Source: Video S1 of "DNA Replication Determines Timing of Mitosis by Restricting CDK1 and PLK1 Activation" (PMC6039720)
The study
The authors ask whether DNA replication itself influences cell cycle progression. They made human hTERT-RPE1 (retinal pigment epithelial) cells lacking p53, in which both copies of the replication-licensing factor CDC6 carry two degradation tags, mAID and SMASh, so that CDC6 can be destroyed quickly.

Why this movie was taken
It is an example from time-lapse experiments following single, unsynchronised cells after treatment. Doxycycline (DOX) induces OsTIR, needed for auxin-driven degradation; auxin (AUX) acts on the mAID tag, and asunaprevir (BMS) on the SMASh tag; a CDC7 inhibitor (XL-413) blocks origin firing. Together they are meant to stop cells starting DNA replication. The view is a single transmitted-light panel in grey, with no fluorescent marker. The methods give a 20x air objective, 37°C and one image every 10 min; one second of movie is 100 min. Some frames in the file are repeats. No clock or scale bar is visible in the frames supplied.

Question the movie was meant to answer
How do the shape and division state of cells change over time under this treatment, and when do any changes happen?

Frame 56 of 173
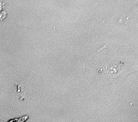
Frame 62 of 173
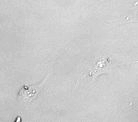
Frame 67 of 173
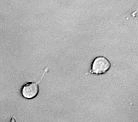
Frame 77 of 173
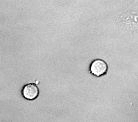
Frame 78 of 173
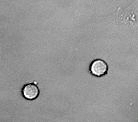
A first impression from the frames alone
The sisters round within about one or two imaging steps of each other after about nine hours of independent movement. Seen: both are thin at frame 61, both thicken by 63, and both are nearly round by 65-67, although one had been stalling and the other crawling and reversing. Established: sister cell-cycle lengths are often correlated. Inference: an inherited state such as cyclin, CDK activity or mitogen memory may set the time. With S phase absent, one major source of sister variability would be gone, so synchrony could be tighter than in untreated sisters. One pair cannot show that.

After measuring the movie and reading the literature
Sister cells rounded up together after replication block
In the one sister pair filmed, both cells, treated to stop DNA copying, rounded up within about one 10-minute image of each other some 9.5 hours after birth, which the known similarity of sister cell cycles can explain, and they left the rounded state about five hours apart.

The decisive test, comparing many sister pairs with unrelated pairs, with and without treatment, cannot be run: there is one pair and no other movie.

What is seen, in 1 of 1 pair: a mother cell divides between frames 7 and 8, and its daughters flatten and move apart. They stay thin until frame 61, then thicken and round up together by 67-68. Rim contrast and outline circularity agree between the two within about one 10-minute frame. Birth to rounding takes about 9.5 hours. The observation is confirmed.

Two checks weakened my first account. Image contrast drops at frame 62, as rounding begins, so sub-frame timings should not be trusted. It does not cause the rounding: outlines retract and stay round, and a similar drop at frames 71-72 changes no shape. Also, few neighbours are visible. During the rounding only the tip of one already bright cell comes and goes at the edge; a flat neighbour is in view from frame 67 and stays flat. A shared outside trigger is unlikely but not excluded.

The cause is untested. Sister cycle times are often similar: a correlation of 0.73 in one colon cancer line, and high correlations of phase durations in RPE cells. Among 44 treated tracks read by eye from Fig 3D, random pairs agree within 10 minutes 3% of the time; with ordinary sister correlation, 7-13%. So this pair mildly favours shared timing, and does not require unusual tightness.

The idea that losing S phase should tighten sister timing rests on a weak premise: in RPE cells S phase is the least variable phase and G1 supplies most variance. Replication stress does make sisters less alike, so a milder version remains open. Cyclin, CDK activity, mitogen memory and even DNA synthesis are unseen in these cells.

The pair does not stay together. The right cell breaks up around frames 138-140, the left flattens or collapses around 169-171, after about 12.3 and 17.5 hours rounded; the left's end is gradual.

The paper reports early re-entry, plots single tracks and scores entry by rounding; I found no sister comparison. Nearest is Chao 2019 on sister correlations in replicating RPE cells. What is left as new is one hand-picked example, of low interest.

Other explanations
1. Chance agreement of independent timers, about 15%. For: 3-7% per pair, and the movie was hand-picked. Against: prior evidence that sisters correlate.
2. Tighter-than-normal synchrony because S phase is absent, about 7%. For: the closeness is better than the median expected (simulated median gap 42-76 min at rho 0.7-0.9 near 9.4 h). Against its premise: in RPE, S phase has the narrowest distribution and S-G2-M supplies a relatively small part of variance. The treated tracks remain broad (SD 3.9 h), although that is spread between cells, not between sisters. Untested directly.
3. Shared outside trigger, about 5%. For: both cells change together at a frame where image contrast also changes, and no whole flat bystander is in view during rounding. Against: contrast changes elsewhere without rounding (frames 71-72), and a flat cell is present by frame 67 and stays flat.
4. Rounding that is not mitosis (detachment, toxicity), about 1-3%. Against: the mother rounds similarly and divides, and the paper scores mitotic entry by rounding. Chromatin is unlabelled, so mitosis is inferred.

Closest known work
Nearest: PMC6423720 Chao 2019 (opened): RPE, U2OS and H9 sisters have highly correlated phase durations; S phase least variable, G1 dominant in RPE. Same: RPE, sister timing, 10-min imaging. Differs: cells replicate DNA.
PMC12176655 (opened): unperturbed sisters show little heterogeneity in G1 length and S onset; replication stress or radiation increases it. Differs: stress, not absence of replication.
PMC6299096 (opened): sister intermitotic correlation 0.73, death-time correlation about 0.64, colon cancer cells, cisplatin.
PMC7018508 (opened): cycle-length similarity of sisters and inherited variables in lineage trees.
PMC6039720 (source, opened): early mitotic entry, no sister comparison.
PMC3006339 (abstract; opened for the word sister, no match): arrest ends by competing slippage and death.
Left as new: only one example of close sister entry in cells treated to block replication.

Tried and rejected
Repeated frames: none detected. Contrast change at frame 62: real, so my first statement that debris contrast was steady was wrong; rejected as the cause of rounding because outlines retract and a similar change at 71-72 has no effect. Bystanders as proof against a shared trigger: too few in view to prove it. Unusual tightness: not required, 7-13% within 10 min under assumed ordinary sister correlation. S phase as a major variance source in RPE: published data disagree. Literature searches for sister timing without replication, or sister divergence in arrest, gave no direct match.

